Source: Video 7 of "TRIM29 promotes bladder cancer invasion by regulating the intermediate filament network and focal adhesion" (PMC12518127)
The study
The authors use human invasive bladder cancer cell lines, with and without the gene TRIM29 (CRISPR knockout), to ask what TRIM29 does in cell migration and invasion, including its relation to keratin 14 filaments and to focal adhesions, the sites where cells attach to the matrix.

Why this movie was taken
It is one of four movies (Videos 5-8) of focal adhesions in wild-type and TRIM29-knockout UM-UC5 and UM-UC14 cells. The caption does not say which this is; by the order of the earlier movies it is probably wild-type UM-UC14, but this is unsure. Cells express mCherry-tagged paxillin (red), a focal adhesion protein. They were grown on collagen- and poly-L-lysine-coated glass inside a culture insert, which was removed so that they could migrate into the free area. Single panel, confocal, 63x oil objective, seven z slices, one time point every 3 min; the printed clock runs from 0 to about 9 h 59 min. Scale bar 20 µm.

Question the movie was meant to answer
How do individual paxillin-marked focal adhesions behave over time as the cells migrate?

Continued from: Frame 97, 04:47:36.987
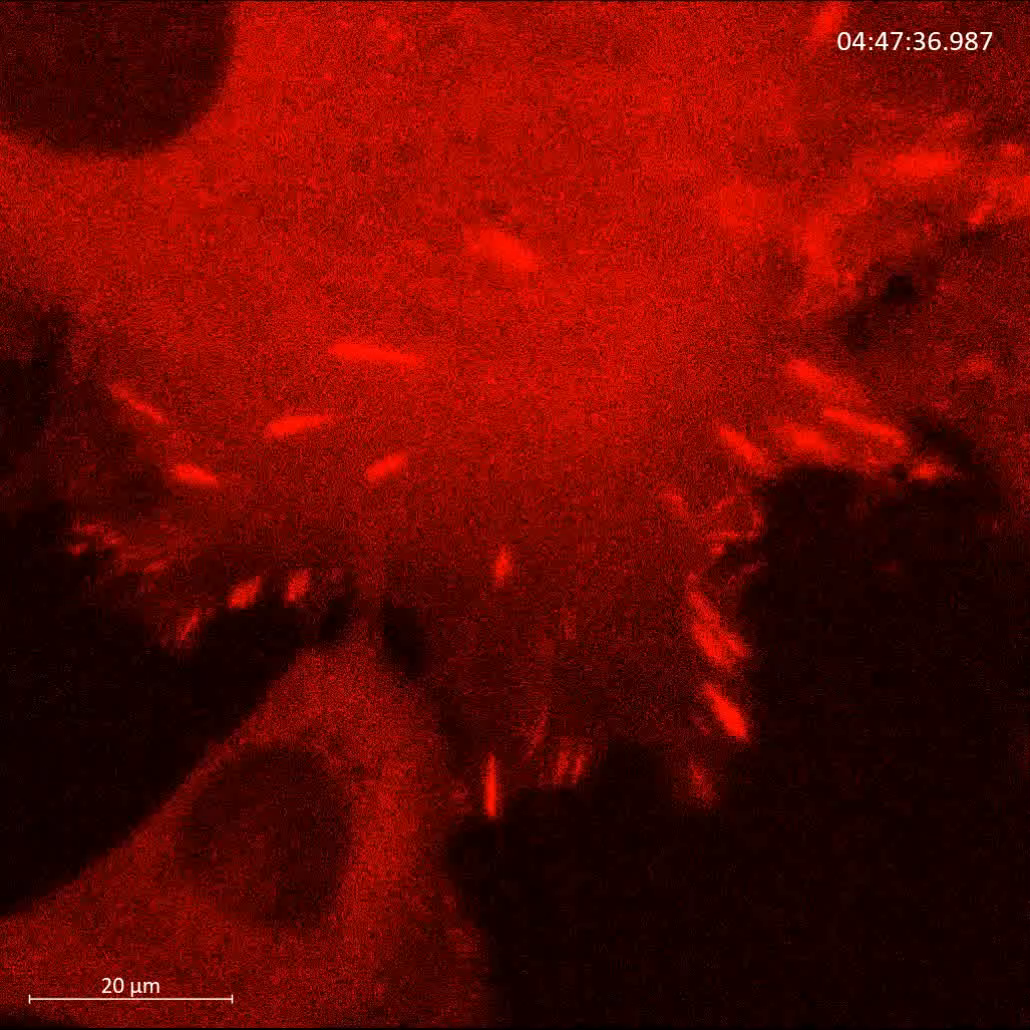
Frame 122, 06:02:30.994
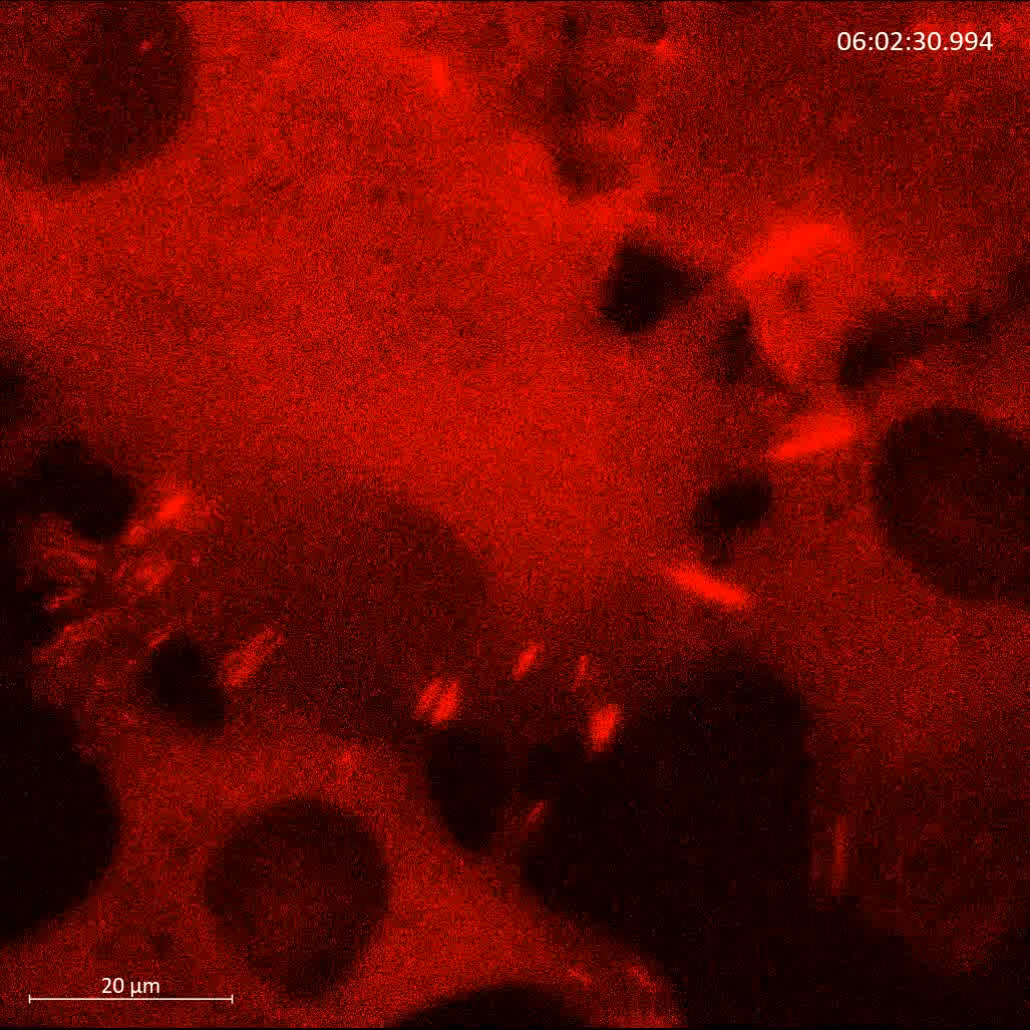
A neighbouring cell crawls into the open space and re-forms a border along one flank of the upper cell. Its nucleus comes back into view beside that flank by about 5 h 06 min. A neighbour's nucleus lay there until about 3 h 20 min and then hovered at the edge of view, so this third cell is probably the same one returning. Its dim front spreads over the bare glass, with slender paxillin streaks near the tip by 5 h 50 min. Contact is incomplete: gaps persist along the border.

The upper cell's front stalls and then pulls back. Its first front rod grows to roughly 10 µm by 5 h 23 min, beside parallel rods sharing the load. By 5 h 38 min they are fraying, and only short remnants stay, several micrometres farther in. Crowding could have tipped the balance toward contraction, but this cell has retracted without it before.

A border rod slides inward about 6 µm over 40 min without dissolving. The innermost rod slides a further 8 µm toward the cell centre at about 8-9 µm long, then shrinks from about 5 h 35 min and is nearly gone by 5 h 50 min. Followed since about 3 h 15 min, it has slid about 20 µm while growing and then shrinking, so this adhesion lived over 2.5 h.

The lower cell re-broadens its contact and extends a new arm tipped with small streaks, while its nucleus moves about 7 µm.

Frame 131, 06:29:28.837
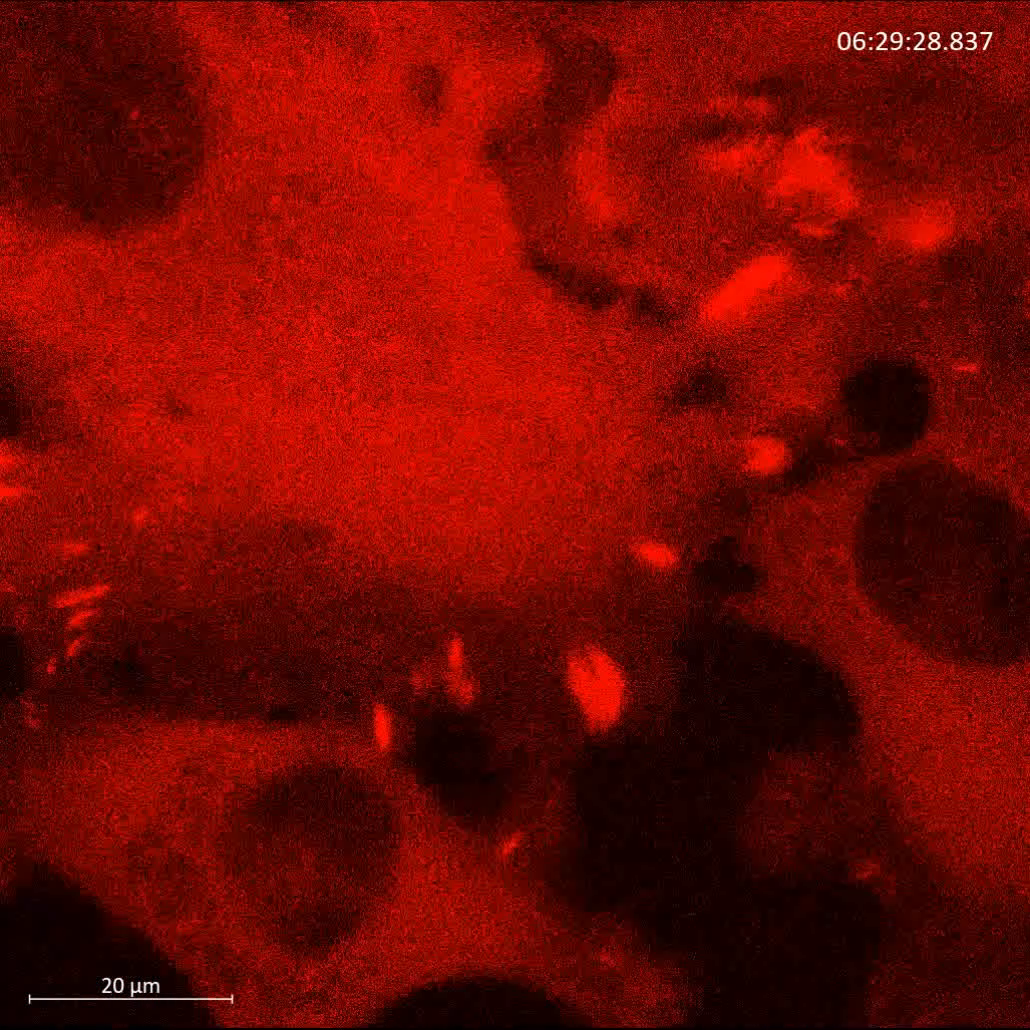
The upper cell consolidates its pulling front while neighbouring cells close space around it. One front adhesion thickens from a small rod into an 8 µm plaque and moves inward about 4 µm, whereas the paired rods beside it fray, so load has probably passed to the plaque. Two border rods also shift about 5 µm inward, but shrink by roughly half: sliding again does not predict growth. The diffuse border cluster condenses into a 9 µm rod. A crevice now separates it from the upper cell, so it probably belongs to the neighbour.

On that neighbouring side, a bright paxillin mass enters by 6 h 17 min, sweeps about 20 µm in 12 min and breaks up, too fast for a firmly anchored adhesion. It is probably a retracting edge or fold. The third cell's nucleus advances about 5 µm, and a dim lobe, perhaps its own, enters the remaining gap.

The lower cell spreads sideways and gains a small corner rod. A gap opens along its contact from about 6 h 11 min, but is largely filled by a dim sheet by 6 h 29 min.

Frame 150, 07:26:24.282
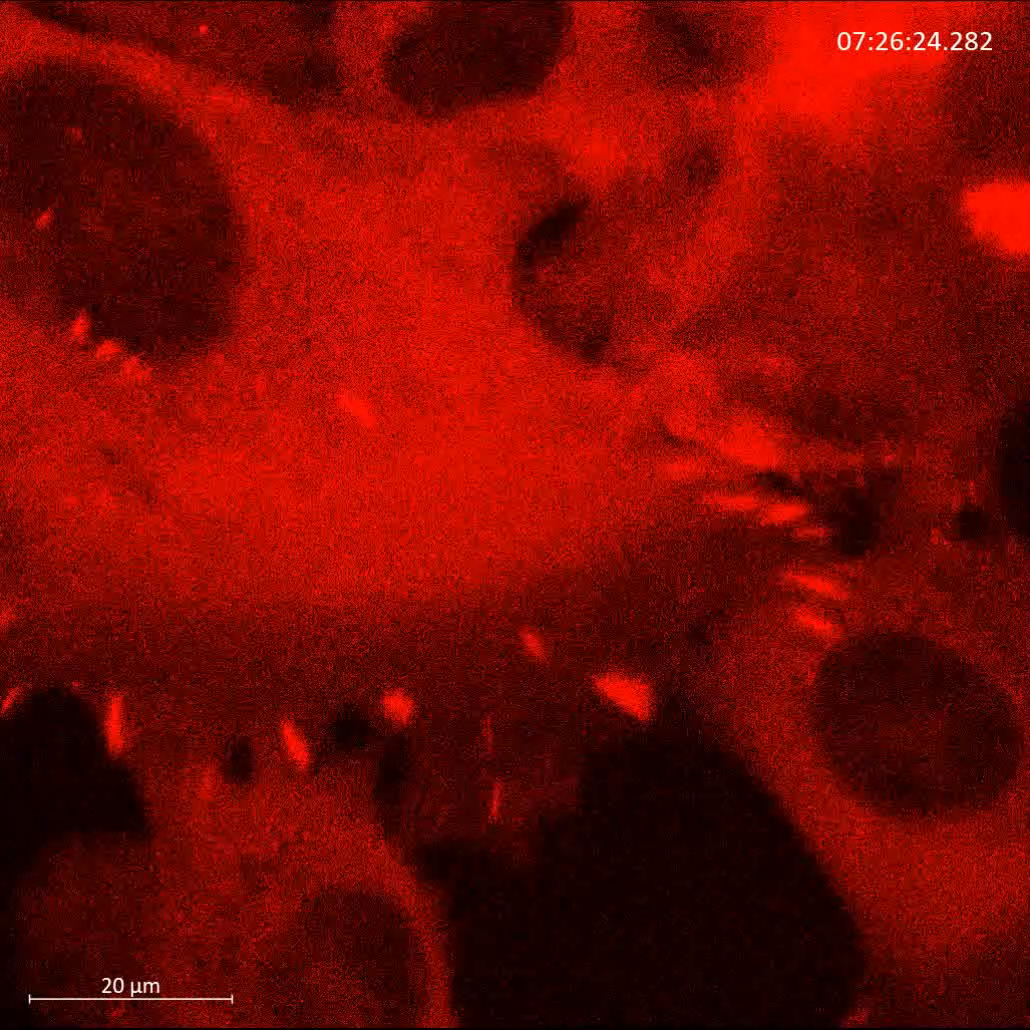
The upper cell brings its body up behind an anchored front while the lower cell pulls away. The upper nucleus advances about 9 µm with little net margin advance, consistent with traction from held anchors. The thick plaque reaches only fragments by about 6 h 47 min. A rod appears beside it by 6 h 38 min and lasts through this interval, sliding about 5 µm along the concave edge while turning, as expected if the load changes direction. Another front rod persists throughout almost in place, lengthening, then becoming compact.

The lower cell withdraws its side contact between about 6 h 47 and 6 h 59 min, and its nucleus moves roughly 10 µm away. By 7 h 26 min, a dim sheet with slender new paxillin streaks enters the opened gap; it is probably the upper cell's next protrusion.

The third cell's nucleus travels about 16 µm along the upper flank. Parallel border rods multiply, although one early pair fades by 7 h 08 min and new ones form farther out, suggesting renewed grip. The neighbour's 9 µm rod also disappears.

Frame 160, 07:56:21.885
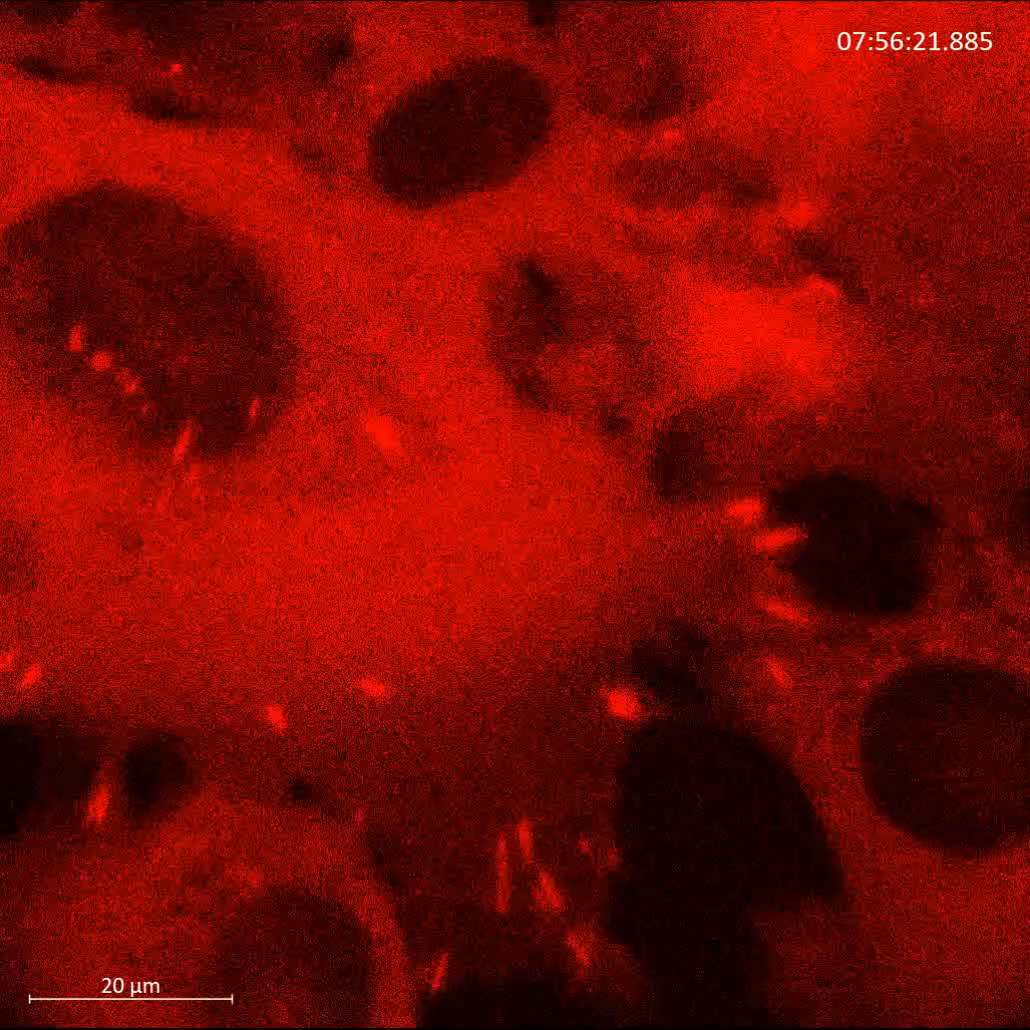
The upper cell resumes advancing at its front. The dim sheet pushes roughly 13 µm into the gap and lays down slender paxillin streaks as it goes. One streak, present by 7 h 32 min, hardly moves through 7 h 56 min while the edge passes it, so it is probably a substrate-bound anchor. Behind this edge, older adhesions turn over: the compact front plaque shrinks, one rod disappears, and two others slide about 3 µm inward.

The upper nucleus travels about 11 µm toward the front and passes over a row of paxillin spots that shift only about 1 µm, so the nucleus moves over fixed contacts rather than dragging them along.

Along the flank, a gap widens to roughly 15 µm as the third cell's nucleus moves away. Several border rods are lost; those remaining on the upper cell's edge probably belong to it and slide a few micrometres inward.

In the neighbour, another bright mass crosses about 25 µm, curling into a band before dispersing. No bare gap opens behind it, favouring a ruffle or fold over the retracting edge I also considered.

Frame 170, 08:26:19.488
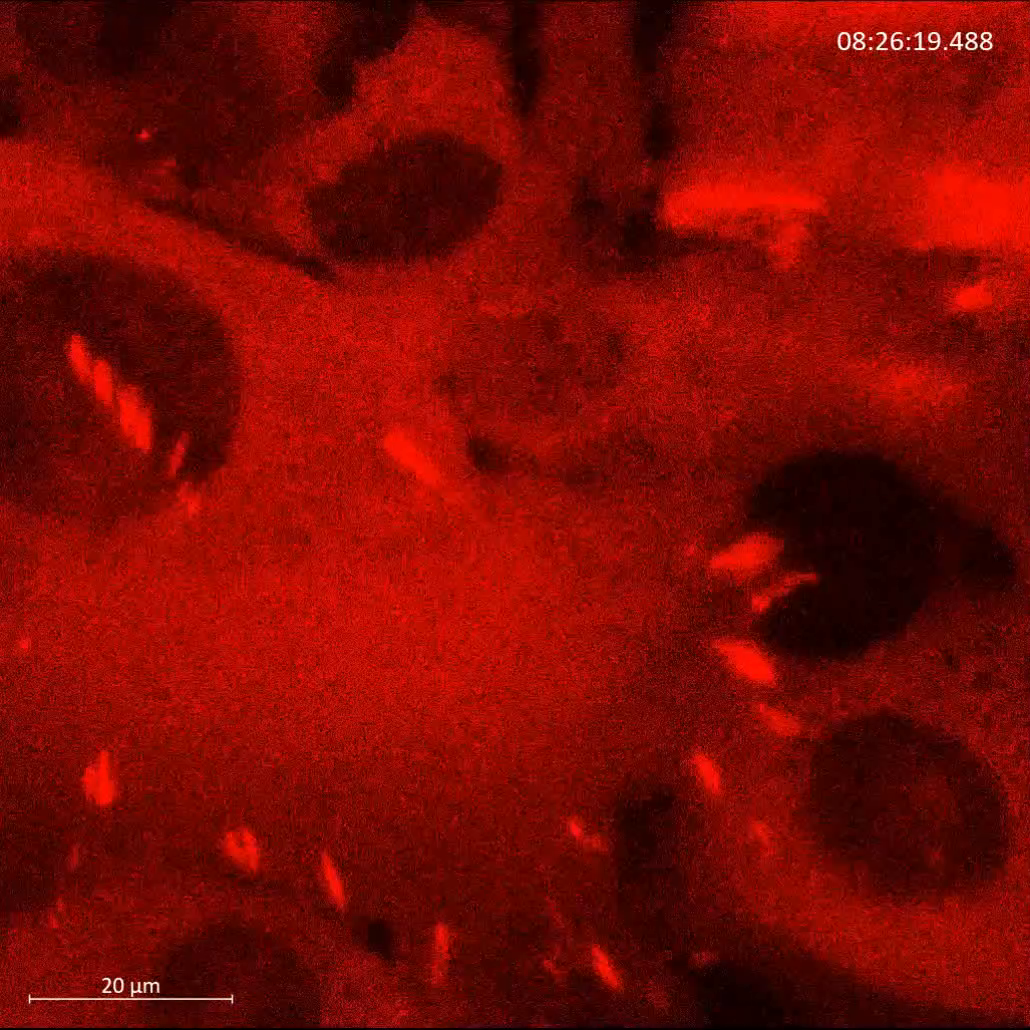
The upper cell reinforces anchors well behind its front. Beneath its nucleus, small paxillin dots lengthen and thicken from about 8 h 11 min into rods that nearly merge, the largest about 6 µm long, while their positions barely shift. The nucleus moves about 7 µm over them. Adhesion growth is therefore not confined to the edge; tension from stress fibres beneath the nucleus is a probable cause, since a focus shift alone would not explain the lengthening.

At the front, a dim sheet fills most of the large gap within about 9 min, though either bordering cell could own it. Several slender streaks disappear by 8 h 26 min and new rods form closer to the lower cell, yet one outer streak stays almost in place throughout.

Along the flank, the gap widens slightly. Two border rods slide roughly 3 µm inward while thickening, so sliding and growth coincide here, unlike in the earlier shrinking pair.

On the neighbouring side, clefts open beside another bright band, making retraction plausible again.

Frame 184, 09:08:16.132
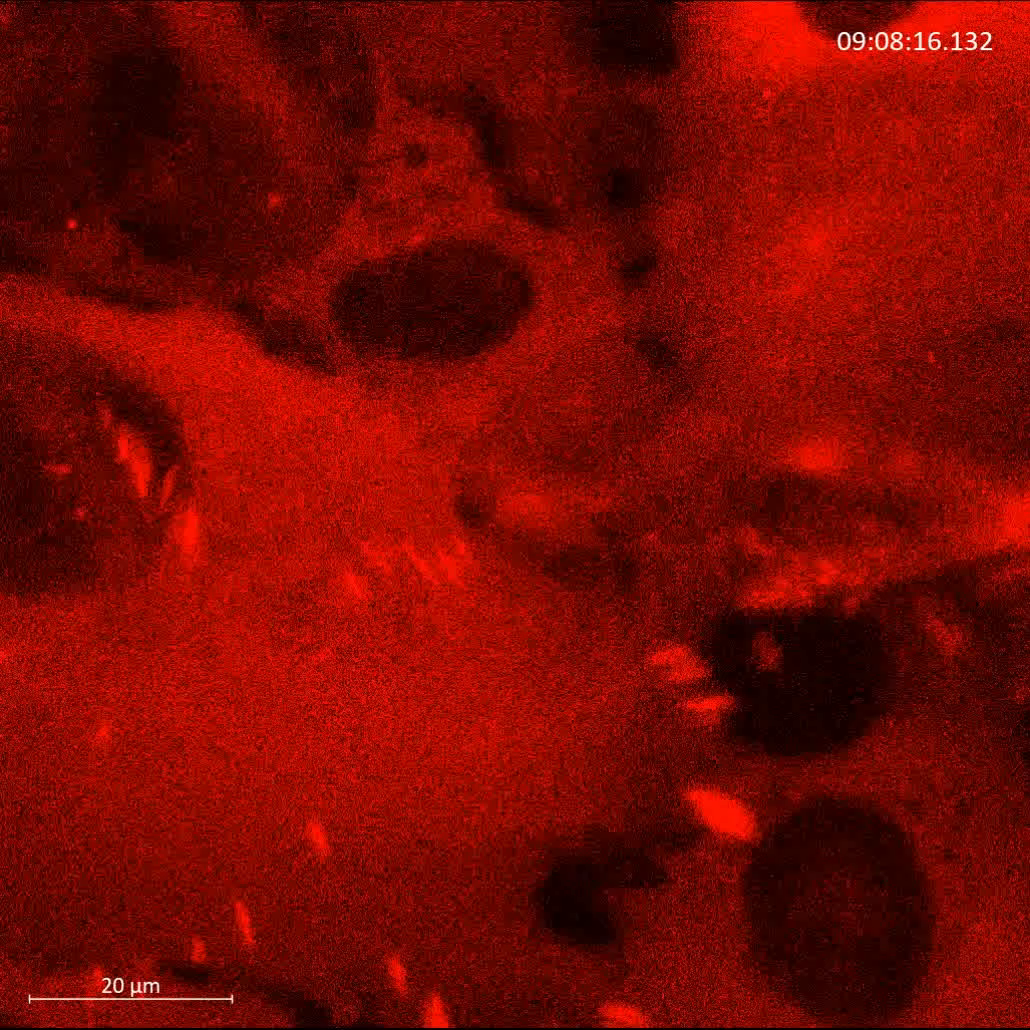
The upper cell pulls inward from several sides at once, probably by actomyosin contraction. A thick flank rod slides about 7 µm toward the cell centre and finally dims, while front rods slide about 4 µm inward and fade. The rods beneath the nucleus, nearly fixed until now, shift about 6 µm roughly with it and fray, so my fixed-contact picture held only temporarily. Beside them, the cell withdraws its border as the adjoining cell's nucleus moves in about 10 µm. A single rod there disperses by about 8 h 47 min, and a row of small streaks replaces it farther inside. Only the corner by the third cell strengthens: a faint spot grows into a 7 µm plaque while sliding inward, probably taking load from the rod fading beside it.

The flank gap widens until about 8 h 53 min, crossed by a thin strand resembling a retraction fibre. A ragged, paxillin-bright neighbouring edge then closes much of it within 15 min, consistent with a ruffling protrusion. The third cell's nucleus moves about 12 µm.

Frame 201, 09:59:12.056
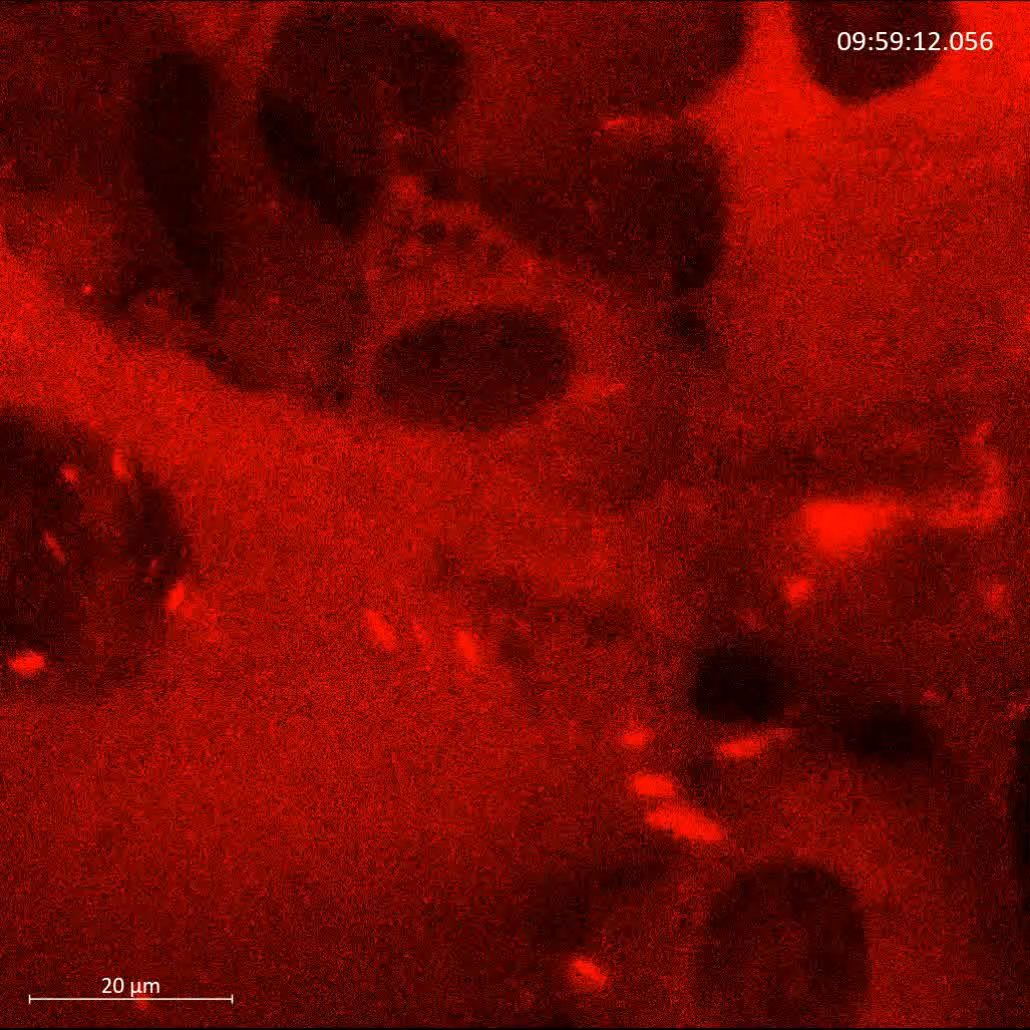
The upper cell keeps contracting along its flank and inner border while its body moves toward the front. Its nucleus travels about 8 µm, and the rods beneath it break into scattered spots. The front rods largely vanish by about 9 h 35 min, probably released behind an advancing edge, though that margin leaves the field. On the adjoining cell's side, the streaks slide about 7 µm inward and resolve into a few discrete rods as that cell's nucleus follows.

The ruffling edge had only briefly narrowed the flank gap, which reopens until about 9 h 26 min. A dim sheet with fresh paxillin streaks then divides and shrinks it. The corner plaque splits into two rods while sliding about 4 µm inward, whereas a new rod nearby stays almost fixed from about 9 h 35 min. The older border pair fades to one spot.

Over ten hours, adhesions grow, slide, split and dissolve in varied combinations; TRIM29's influence requires the companion movies.

